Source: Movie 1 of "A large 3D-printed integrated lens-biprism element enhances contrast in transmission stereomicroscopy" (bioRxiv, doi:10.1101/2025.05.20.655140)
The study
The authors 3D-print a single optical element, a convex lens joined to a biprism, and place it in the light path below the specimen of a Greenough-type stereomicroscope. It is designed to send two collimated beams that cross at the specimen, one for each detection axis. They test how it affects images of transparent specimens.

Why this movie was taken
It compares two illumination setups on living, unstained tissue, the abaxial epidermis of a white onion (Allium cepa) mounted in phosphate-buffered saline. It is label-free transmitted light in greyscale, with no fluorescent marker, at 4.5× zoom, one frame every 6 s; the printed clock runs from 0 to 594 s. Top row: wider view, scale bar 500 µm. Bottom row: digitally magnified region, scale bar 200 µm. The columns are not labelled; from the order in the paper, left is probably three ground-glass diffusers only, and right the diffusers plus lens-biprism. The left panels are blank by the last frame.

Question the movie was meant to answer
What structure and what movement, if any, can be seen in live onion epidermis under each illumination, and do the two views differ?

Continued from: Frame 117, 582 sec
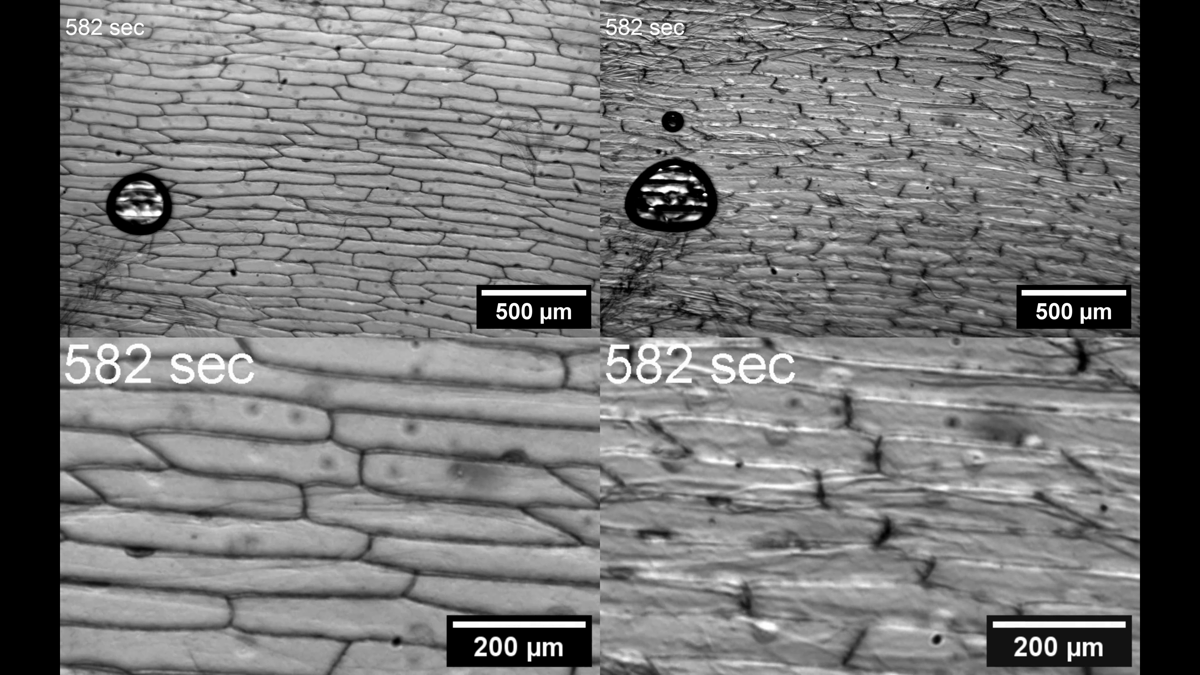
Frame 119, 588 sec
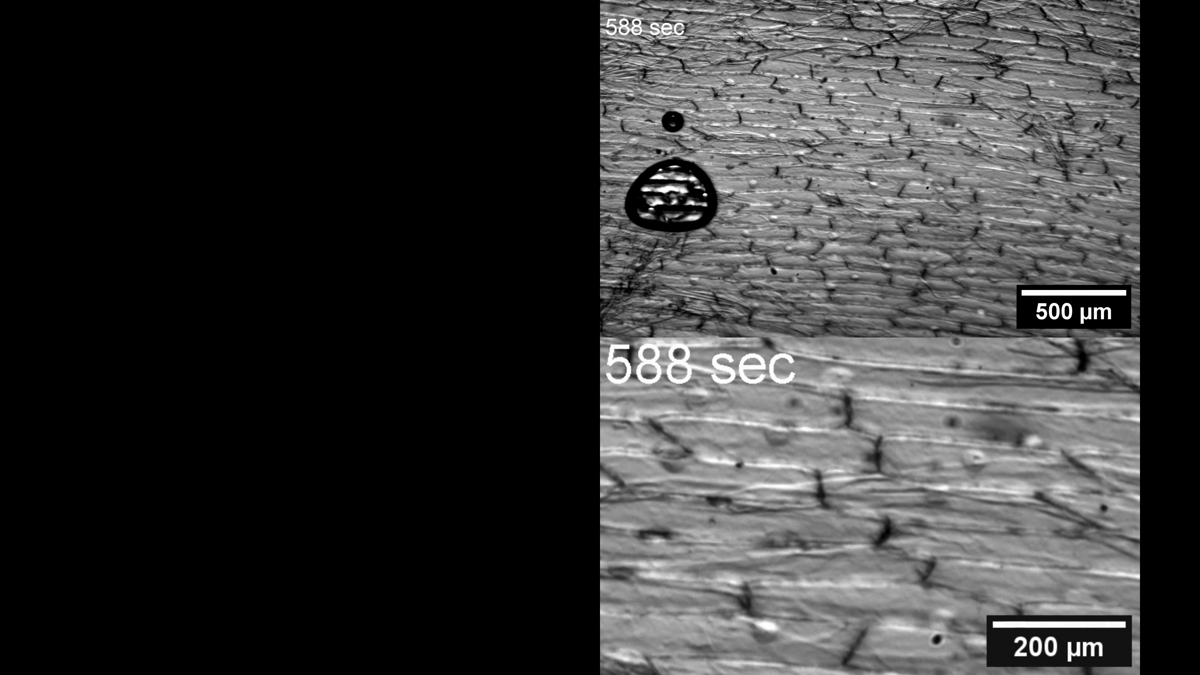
The epidermis makes very little change over this 6 s step under the presumed lens-biprism: side walls, dark cell ends and attached bodies stay in place, and movement along most walls is too small to resolve in one step. One lane toward the hooked end may shift by about 2 µm. The presumed diffuser view goes blank because that recording has ended, so it says nothing further about those cells.

The last paired view shows end walls in the same arrangement under both illuminations, so these are very probably the same cells, though the differing bubbles suggest they were recorded at different times. The dark cell ends therefore coincide with fixed end walls, while the branches, the streaks and the features moving along the walls are largely missed by the diffusers. The diffuser recording cannot serve as a simultaneous control: streaming may have been weaker then, or simply too low in contrast to see.

The two-way movement followed so far fits cytoplasmic streaming, probably along actin.

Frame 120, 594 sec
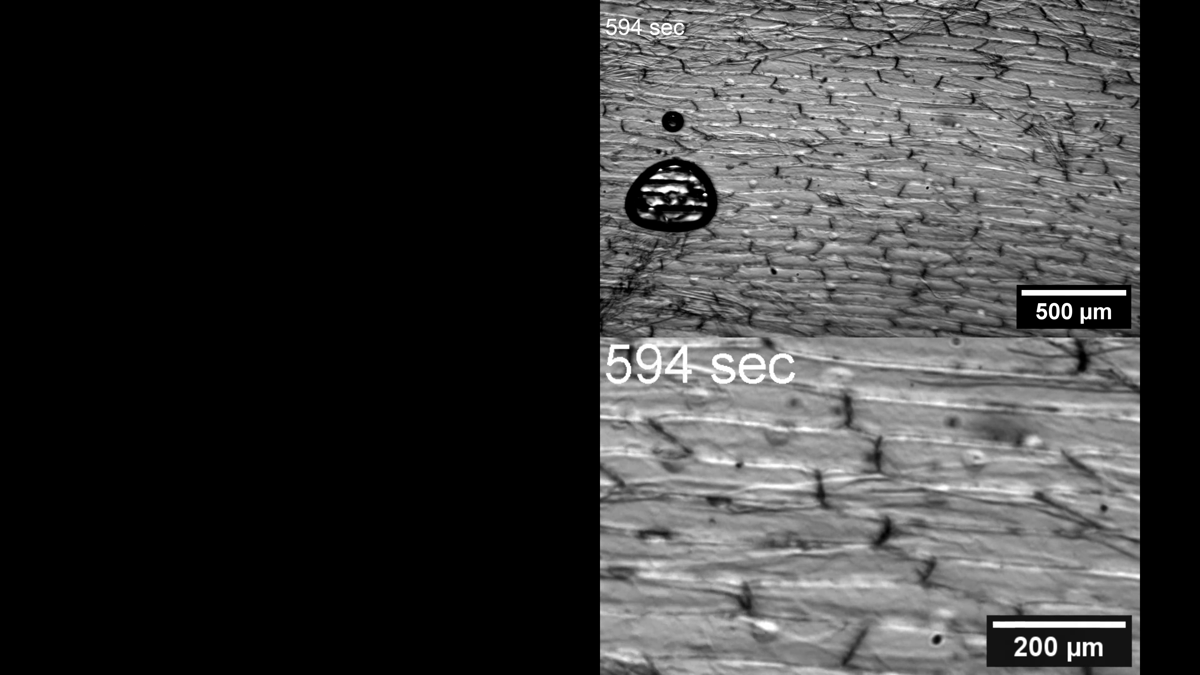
The epidermis makes almost no resolvable change over this last 6 s step. Under the presumed lens-biprism, side walls, dark end walls, the oblique end with its faint lower material and the fine lengthwise streaks all keep their form, and shifts along the walls are at most about 1 µm. A grainy dark patch on one wall of the hooked-end cell, perhaps clustered organelles, also keeps its place. The diffuser recording has ended.

Over the whole recording, the cells kept their outlines, with no visible plasmolysis or growth. Under the lens-biprism, features travelled along side walls in opposite directions on the two sides of single cells, at about 0.3–0.6 µm/s early and roughly half that or less later, and fine material at some cell ends came and went over tens of seconds. This is directed transport and probably cytoplasmic streaming; a role for actin and myosin is inferred from other plant cells, and fluid moving in the wall space remains possible. The diffusers showed mainly walls and a passive slip.

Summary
White onion epidermis is a sheet of turgid, elongated cells cemented along their walls. In such cells, a thin cytoplasmic layer surrounds a large vacuole, and in other plants myosins drive organelles through it at mean speeds of 0.6–3 µm/s (PMC4591342).

Cell outlines stayed constant, with no visible plasmolysis or growth. Under the presumed lens-biprism, dark and bright features travelled along the side walls throughout, at about 0.3–0.6 µm/s early. At least three cells carried them in opposite directions along their two sides, like the two halves of a loop. Movement weakened in the last three minutes, with no loss of sharpness. Fine material at cell ends, where such a loop would turn, changed over tens of seconds: the hooked end lost its lower arm between about 246 and 290 s and was a slender line by 354 s; a separate oblique end had a lower arm that was dark near 240 s, pale by 306 s, dark at 432 s and fragmented by 486 s.

Under the presumed diffusers, the sheet slipped about 8 µm in two jerks by 36 s, then stayed put until the recording ended at 588 s.

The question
The movie answers most of it. Structure: the diffusers show mainly continuous wall outlines, while the lens-biprism adds streaks, branched cell ends and half-disc bodies on side walls, probably nuclei, in very probably the same cells.

Movement: the lens-biprism shows directed transport, most simply cytoplasmic streaming. In the wider view, consistent directed movement covers about 40% of the tissue, split evenly between the two directions, against about 8% under the diffusers. Opposite directions within one cell rule out drift, and focus or lighting changes would not give steady travel. Fluid moving in the wall space could contribute, and single organelles were not identified. In three of the strongest lanes the diffusers show faint movement in the same direction, so the views probably differ mainly in contrast; because they were probably recorded separately, a difference in streaming cannot be excluded.

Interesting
1. Opposite sides of one cell carry material in opposite directions, and dark material gathers and leaves at its ends. This could mean that the ends are turning points where cytoplasm pools. Sure of the directions, less of the pooling. Test: image an actin reporter and mitochondria faster than once per second, with and without latrunculin B, which should stop cytoplasmic but not wall-space flow.

2. Streaming slows: image change per step falls by about half between the early minutes and the end. Light, buffer or falling oxygen under the mount could be responsible. Fairly sure of the slowing, unsure of the cause. Test: repeat with intermittent light, and with oxygenated buffer.

3. The smaller bubble in the lens-biprism recording shrinks by about 29% in diameter by 594 s. Gas is probably dissolving, and respiring tissue might help by drawing down oxygen. Sure of the shrinkage, unsure of any tissue role. Test: measure oxygen and bubble size with living, killed and no tissue.

